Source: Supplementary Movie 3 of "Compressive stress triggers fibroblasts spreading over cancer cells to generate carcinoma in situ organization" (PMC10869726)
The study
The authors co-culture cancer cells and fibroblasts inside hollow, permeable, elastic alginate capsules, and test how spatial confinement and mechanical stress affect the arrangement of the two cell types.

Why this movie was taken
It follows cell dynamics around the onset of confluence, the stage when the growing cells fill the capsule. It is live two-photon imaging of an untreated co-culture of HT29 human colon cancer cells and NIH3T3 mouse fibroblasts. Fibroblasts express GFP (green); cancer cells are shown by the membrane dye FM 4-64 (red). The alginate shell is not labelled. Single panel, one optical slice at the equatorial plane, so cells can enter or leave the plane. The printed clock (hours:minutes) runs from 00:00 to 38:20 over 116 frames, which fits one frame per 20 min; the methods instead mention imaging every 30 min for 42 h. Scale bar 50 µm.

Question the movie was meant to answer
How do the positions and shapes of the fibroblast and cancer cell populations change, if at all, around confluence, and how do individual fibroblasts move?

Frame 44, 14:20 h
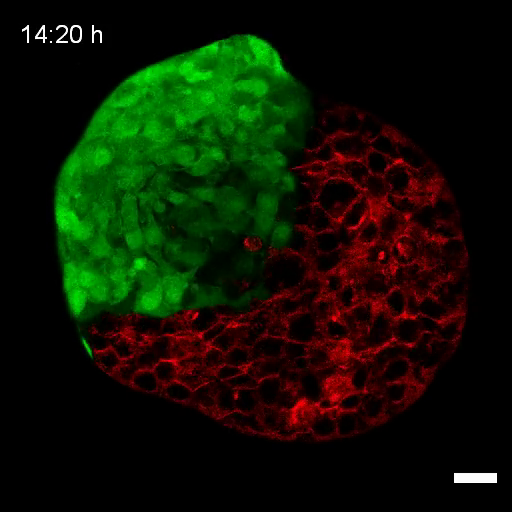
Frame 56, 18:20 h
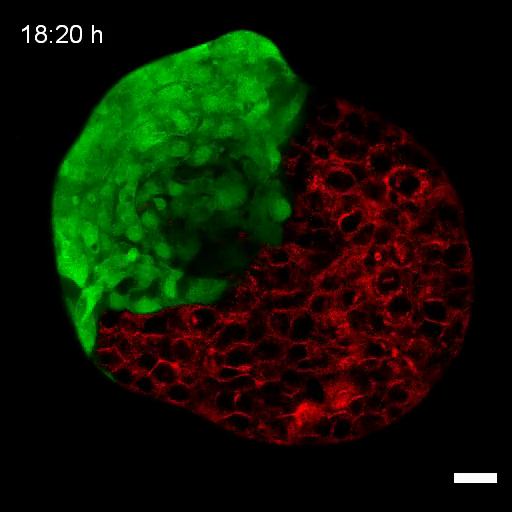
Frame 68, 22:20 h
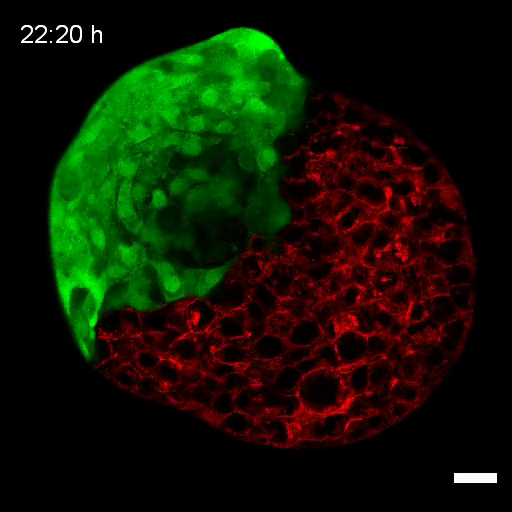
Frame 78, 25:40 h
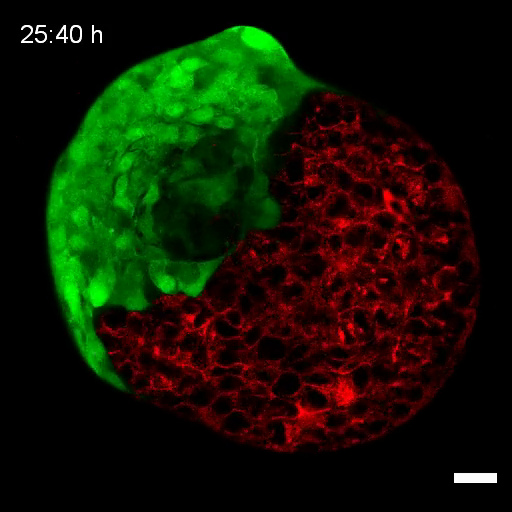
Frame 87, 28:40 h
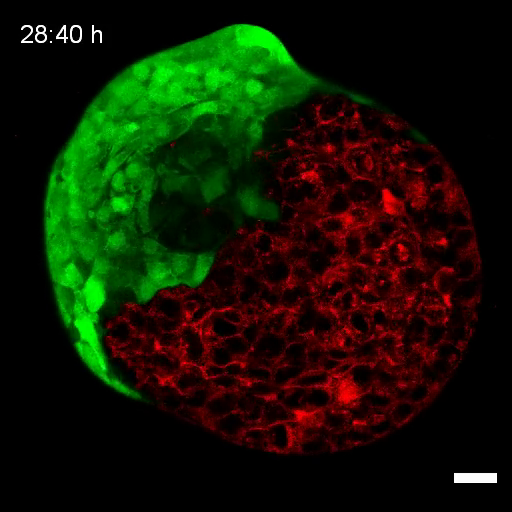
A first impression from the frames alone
A large rounded HT29 hollow becomes three-cornered and is replaced within 20 min by several small profiles. Seen: a smooth hollow 45-50 µm across its rim appears by 20:40, persists for more than 2 h, turns three-cornered at 23:00 and is gone by 23:20, with surrounding cells in place. Its clear interior and rounding fit an unusually large mitotic cell, and the three-cornered ending would fit a multipolar division. Equally, a lumen could have ruptured or drained and collapsed. Known: polyploid giant cancer cells and multipolar divisions occur in carcinoma lines. No chromosomes are labelled here.

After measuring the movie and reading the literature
Two large colon cancer cells divide three ways
In one ball of colon cancer cells and fibroblasts, two unusually large cancer cells became round, stayed round for about two to three hours, then took a three-lobed shape and split into what look like three or more cells, a faulty division already known in this cell line.

The missing tests come first: no DNA or spindle label, no z-stack, no unconfined control. Daughter number and ploidy are therefore inferred, and any role of confinement is untested.

Within those limits the hollow is real and is best read as a dividing cell, not a lumen. At f54-61 the site holds a fixed, nucleus-shaped void beside a bright membrane-rich patch. Within two or three frames a smooth rim forms, the bright material clears to the edge, and a round body of constant radius (21.5-22.5 px) stays from f64 to f69. Intensity rises smoothly from a nearly empty centre to the rim, which fits internal membranes being pushed outwards in mitosis. At f70 the outline is three-cornered, and the threefold component rises from at most 0.03 to about 0.15, although one of two thresholds calls only two lobes. One frame later several small profiles lie within the old outline; two nucleus-like voids clearly persist to f96.

The strongest support is a second case the first reader did not list. At (336,198) a cell with a plain nucleus rounds over f43-47, stays round until f54, is three-lobed at f55 (threefold component about 0.3), and is followed by three dark nucleus-like profiles around a bright centre. Two smaller cells round and then show two profiles, judged by eye. So 2 of 4 followed cells were three-lobed, and they were the two largest; this is not a frequency, since other hollows vanish ambiguously.

Several measurements narrow the claim. The size gap to the largest two-way control is only 1.2-1.3 fold in radius. The round phase (120-140 and 160-200 min) is 4-6 times the published HT-29 value of 31 min, but only about 2-3 times that of the controls in the same movie. Absolute size is unsafe: the movie's bar makes the cell about 51 µm wide and the spheroid over 500 µm, while the 50 µm bar of Fig. 2a, which looks like the same spheroid, is about 2.8 times longer relative to the tissue.

The source paper does not report the events in the text passages, Fig. 2 and supplements examined, and its other movies cannot test them. The biology is known: HT-29 often assembles multipolar spindles though multipolar segregation is rare, confined HCT116 spheroids show three-pole mitoses, and confined HeLa cells make three to five daughters. What remains is two live 3D examples. A z-stack with a histone label, with and without a capsule, would settle daughter number and any role of pressure.

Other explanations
(1) Lumen or fluid cyst that drained (about 4%). For: black interior, clear rim, sudden end. Against: a nucleus-like void precedes it, no slow inflation, cytoplasmic material clears to the rim, several profiles lie inside the old outline, and B and the smaller controls show the same sequence. Apical marker or fluid tracer: not available.
(2) Large bipolar division cut obliquely, or two neighbouring divisions (about 15-25%, higher for A). For: single plane, 20 min interval, A's weaker third lobe. Against: three lobes and three nucleus-like profiles in B. Daughters could re-fuse or fail cytokinesis unseen.
(3) Dying cell or cell-in-cell vacuole (about 2%). For: sudden end. Against: nucleus-like profiles persist for hours (A to f96).
(4) Absolute size wrong (about 50%). Fig. 2a and the movie differ about 2.8-fold; rank within the movie survives, '45-50 µm' does not.
(5) Triggered by confinement or compression: untested. Two cells, one capsule, no unconfined control; HT-29 makes multipolar spindles in ordinary 2D culture.
(6) Light or dye stress lengthening mitosis: cannot be excluded, and fits C and D also being slower than published HT-29.

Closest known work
Nearest: PMC2719800 (passages read): same line, HT-29, in 2D. Multipolar prometaphases are frequent (5-8 poles in 19.5% of multipolar HT-29 cells); multipolar anaphase is rare; 40-67% of CIN cells (HT-29, SW620) with multipolar segregation fail cytokinesis. What is left as new: only two live examples in a 3D, capsule-confined co-culture, in the two largest round cells of the slice.
PMC3848935 (passages read): HCT116 spheroids confined in PDMS; in the confined body 9.1% of mitoses have three poles and 22.7% one; rounding not impaired. Differs: spindle counts from sections, other line, no live multi-daughter division in the passages read.
PMC3382600 (passages read): HeLa confined to 3-7 µm give 3-5 daughters and delayed mitosis, including a 60 µm wide metaphase cell. Differs: single-axis confinement, not a spheroid.
PMC2289843 (passages read): multipolar mitoses in SW480 and others; HEK293 time-lapse with varied daughter number.
PMC9957731 (abstract only): live polyploid giant cells in ovarian cancer organoids, multipolar endomitosis.
PMC5438690 (abstract only): time-lapse of unsuccessful mitosis and binucleation in spheroids.

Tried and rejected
- First automatic ring detector: a check gave no output; the linked version missed the known events A and B, so its null results were discarded. The half-rise edge detector ranks A and B at the top and was used instead.
- No complete census of mitoses was made: 16 candidate rows were viewed and only C and D were accepted, by eye; several others vanish ambiguously. The 2 of 4 is therefore not a frequency.
- Shape analysis of control C was unusable because the edge leaks into neighbours; dark-area segmentation leaked as well, except for A f64-69. So there is no measured bipolar control for the threefold component.
- Movie 4 was checked for the event in red: channel essentially empty.
- Exact daughter number in A: not secure from one slice.

